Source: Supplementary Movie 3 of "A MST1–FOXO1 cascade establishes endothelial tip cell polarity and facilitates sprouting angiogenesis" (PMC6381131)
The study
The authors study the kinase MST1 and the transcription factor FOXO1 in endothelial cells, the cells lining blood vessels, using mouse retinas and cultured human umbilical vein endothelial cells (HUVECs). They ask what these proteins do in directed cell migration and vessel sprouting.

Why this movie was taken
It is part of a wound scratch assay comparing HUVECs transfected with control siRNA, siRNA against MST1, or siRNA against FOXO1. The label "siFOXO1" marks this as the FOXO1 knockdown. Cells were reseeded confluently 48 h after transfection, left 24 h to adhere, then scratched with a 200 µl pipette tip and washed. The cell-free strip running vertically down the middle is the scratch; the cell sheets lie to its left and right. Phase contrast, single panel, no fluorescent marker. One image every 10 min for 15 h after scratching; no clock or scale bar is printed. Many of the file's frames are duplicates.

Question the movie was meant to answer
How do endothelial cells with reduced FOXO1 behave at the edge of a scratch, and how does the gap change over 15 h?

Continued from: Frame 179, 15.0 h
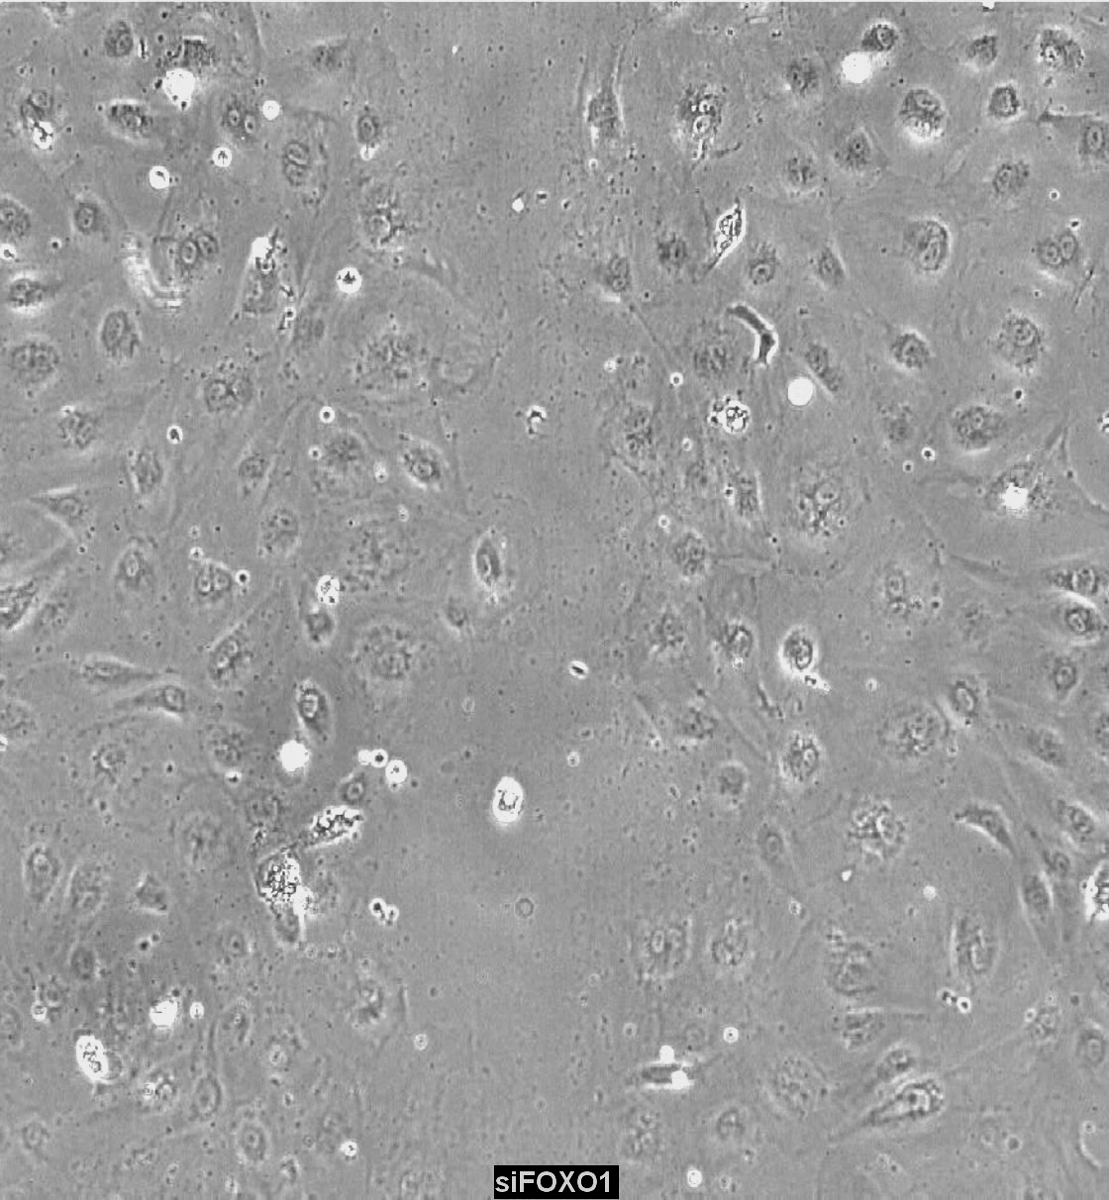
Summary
Wounded endothelial sheets normally close a gap when border cells polarise: Rac-driven actin extends a front, new adhesions hold it, myosin pulls the body forward, and junctions couple the followers. These FOXO1-depleted cells retained spreading and movement. Within 1.2 h border cells spread and a contracted cell reflattened, and by 2.9 h nuclei were moving. One right-border cell then glided far along the wound edge, with a brief inward turn at about 5–7 h. From 6.2 to 9.1 h an upper-left leader completed a protrusion-then-traction step and began another. The leader wandered until about 12.3 h, extended and lost a process around 11.3–12.1 h, then moved nearly alone to the opposite sheet by 13.3 h and settled there.

The small steps added up, and both borders carried nuclei inward. The gap lost about a quarter of its width by 6 h, two thirds by 12 h and three quarters by 15 h. By then the upper gap was roughly a fifth of its original width and the lower gap about a third.

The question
Border cells with reduced FOXO1 spread, form lamellipodium-like fronts and migrate, but many change direction, slide along the wound or lose their fronts. Closure is substantial but incomplete and uneven. In the control siRNA movie, sheets that started across a slightly wider gap in the image closed it completely, with the last openings gone by about 13–14 h; the MST1 knockdown closed only about a quarter. Patches near the border moved about as far in FOXO1-depleted as in control sheets, but less of that path pointed into the gap (roughly 0.3–0.4 against 0.5–0.6). That favours a steering or coordination deficit over lost motility. It remains one field per condition, no scale bar is printed, and the FOXO1-depleted cells look larger and sparser than control, so magnification or density could contribute. Knockdown, polarity and junctions are not visible. In other work, VEGF-activated FOXO1 binds preferentially to tip-cell genes (PMC10914484), which would fit weaker leader behaviour, but this movie does not test it. The 0.0 and 15.0 h frames best show closure; 2.9–5.7 h and 8.3–13.3 h best show irregular steering.

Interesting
First, closure lags beside two bright, granular cells in the lower left border, which persist from 0.0 to 15.0 h. Damaged cells that are neither shed nor passed may hold back their neighbours. The association is clear, the cause uncertain; on the right, a long-contracted body opened into an elongated cell at about 12.3 h, so such bodies are not all dead. Laser-ablating them, or using barrier-made gaps without scraping, would test it.

Second, the leader gripped and deformed a bright particle present mid-gap from 0 h. It held on from about 10.6 to 12.5 h, extended a process past it and withdrew, then left for the far sheet. For part of that time the follower's thin process also touched it. Either attachment may have anchored or steered it, mimicking a polarity defect. The contact with the particle is fairly certain, its effect a guess. Micropatterned adhesive spots, with paxillin imaging in control and knockdown cells, could test this.

Third, several cells have two nuclei, including the broad follower, and I saw no clear division, though a rare one would be easy to miss among the floating bodies. Since active FOXO1 limits endothelial cell-cycle progression in other work (PMC8032556), failed cytokinesis after knockdown is possible, but normal HUVEC variation is equally plausible. Confidence in that cause is low. Nuclear and membrane labels, tracked from before transfection and compared with control siRNA, would decide.

